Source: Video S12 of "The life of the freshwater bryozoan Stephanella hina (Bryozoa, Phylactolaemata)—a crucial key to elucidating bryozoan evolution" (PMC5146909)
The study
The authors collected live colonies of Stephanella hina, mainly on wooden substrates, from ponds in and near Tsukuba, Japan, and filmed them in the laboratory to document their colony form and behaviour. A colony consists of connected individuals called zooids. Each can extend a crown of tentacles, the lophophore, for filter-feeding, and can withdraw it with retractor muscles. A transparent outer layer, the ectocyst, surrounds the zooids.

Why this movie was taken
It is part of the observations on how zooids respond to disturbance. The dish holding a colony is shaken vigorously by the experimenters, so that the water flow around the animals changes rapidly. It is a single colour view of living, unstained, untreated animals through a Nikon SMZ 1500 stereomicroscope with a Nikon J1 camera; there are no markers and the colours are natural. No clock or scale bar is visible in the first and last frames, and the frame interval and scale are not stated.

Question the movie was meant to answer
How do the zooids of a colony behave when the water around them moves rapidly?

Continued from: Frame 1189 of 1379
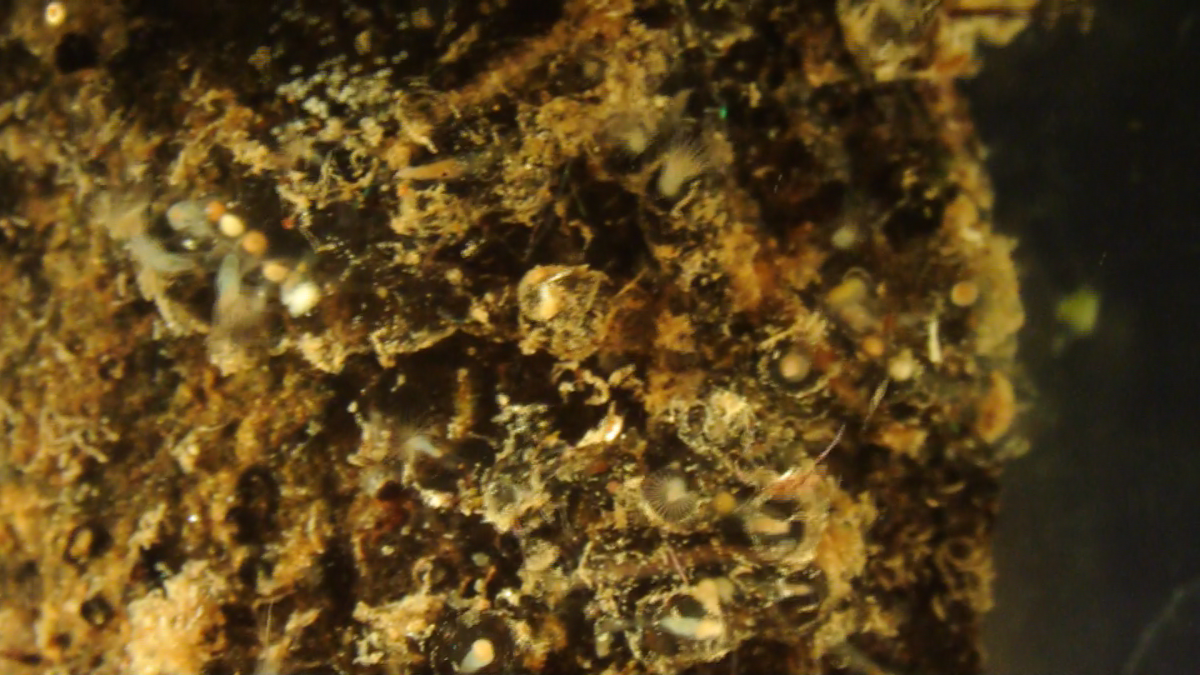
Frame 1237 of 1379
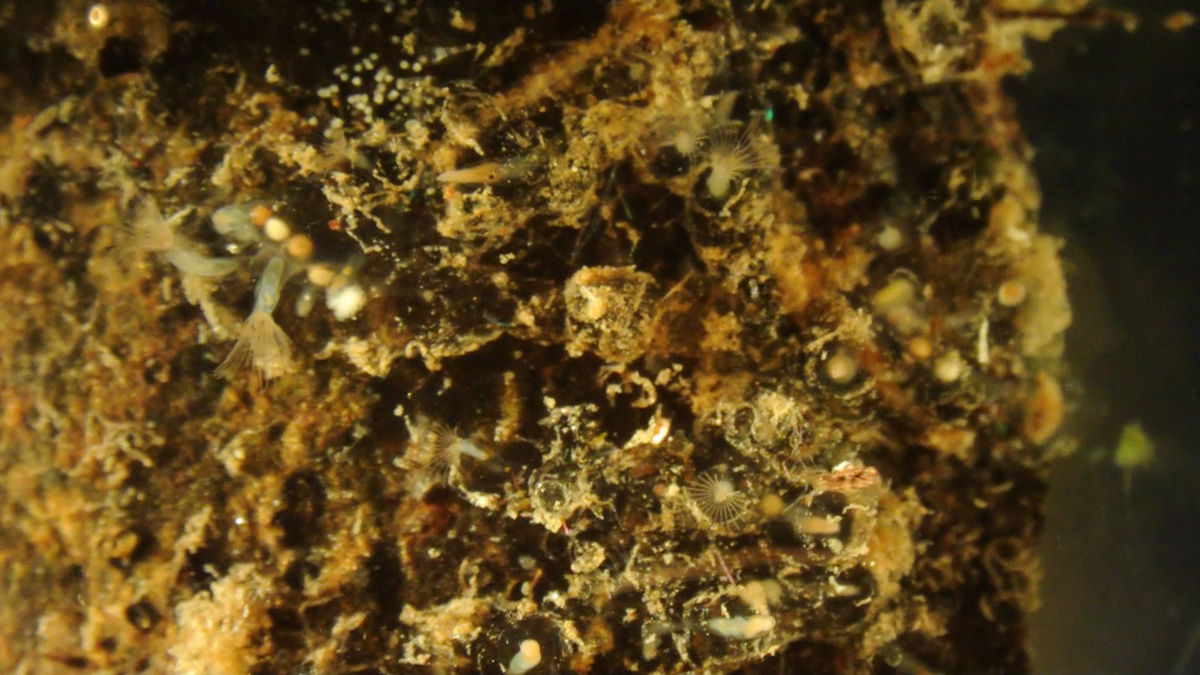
As the water calms, the colony settles into two states: zooids that stayed out regain a feeding posture at once, and those that withdrew stay in. The green particle off the wood's edge jumps at first, then barely wobbles, so the flow is dying down. Over the same period, one of the far-side pair goes from trailing its fan to having its tentacles bent back toward its body, swings through once more, and then holds a steady open bell on a long body. The second slender zooid regains radiating tentacles, the stalked crown farther up spreads again, and the round crown nearer the edge stays even.

Recovery that follows the flow so closely fits elastic recoil of tentacles held everted by coelomic pressure, with retractors probably relaxed. The withdrawn zooids show no such rebound. The lopsided one is a round pale tip inside its ectocyst, the one beside the reddish fragment is a short crownless body, and no crown projects past the wood's edge. The slender zooid is partway back, its orange bundle still closed but with translucent body showing behind it. Stopping the flow is thus not enough to bring a zooid out: it must push the lophophore back through the orifice, probably by slow coelomic pressure.

The reddish fragment folds its trailing thread and comes to rest as the water does, as passive debris would.

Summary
Each zooid feeds with a ciliated lophophore, which in phylactolaemates is everted by coelomic pressure and withdrawn by retractor muscles (PMC7317743). At frame 1 most visible crowns were spread, but two slender zooids and one at the wood's edge were closed bundles, slowly emerging. The first slender zooid and the edge zooid opened at about frames 450-490, and the second slender zooid at about 640-700, all during moderate motion. Open crowns bent, folded and spread again by drag and recoil.

As the strokes became more violent, zooids withdrew: the first slender zooid at about frame 830, the one beside the reddish fragment at about 912, the lopsided crown and the edge zooid together at about 990, and probably a small one near the stalked crown at about 1130. At least six crowns, including the far-side pair, the stalked and round crowns and the second slender zooid, stayed out and regained their fans as the water calmed. By the last frames the slender zooid was partly re-emerged and the lopsided one was just showing tentacle tips at its orifice.

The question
The movie answers it well descriptively. Rapidly moving water does not make the whole colony withdraw: most zooids stay extended and bend with the flow. Moderate shaking produced no retraction I could find, and even let three zooids open. In stronger shaking four zooids clearly withdrew, and a fifth probably did, each within a few frames. The substrate's average movement per three frames was about 1.5% of the field width before frame 790, then roughly 2, 3 and 4% in the later bouts. The first withdrawal followed the fastest stroke so far, and the last coincided with the fastest of all.

This fits a high threshold that differs among zooids. It does not prove that flow itself is the trigger, because loose debris was tumbling against some crowns, exposure time rose along with strength, and there is no unshaken control.

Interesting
1. Withdrawal is fast and return slow. The slender zooid folded its crown within a few frames, yet more than 500 frames later it was still a closed bundle. This asymmetry is certain, and matches retractor muscle against gradual coelomic pressure. Staying out and bending would then save feeding time. Measuring feeding time lost per withdrawal would test that.

2. The lopsided crown and the edge zooid withdrew in the same three frames, while the round crown near them stayed open. The coincidence is certain, its cause is not: a shared violent stroke, a signal between zooids, or touch, since a loose particle crossed the edge zooid's crown just before. Touching one zooid in still water, and shaking debris-free colonies, would separate these.

3. Three zooids opened during shaking, and the slender one crept outward again even in the strongest bouts. Flow need not encourage this, because the edge zooid was already advancing in still water. Emergence rates in still and moving water would test it.

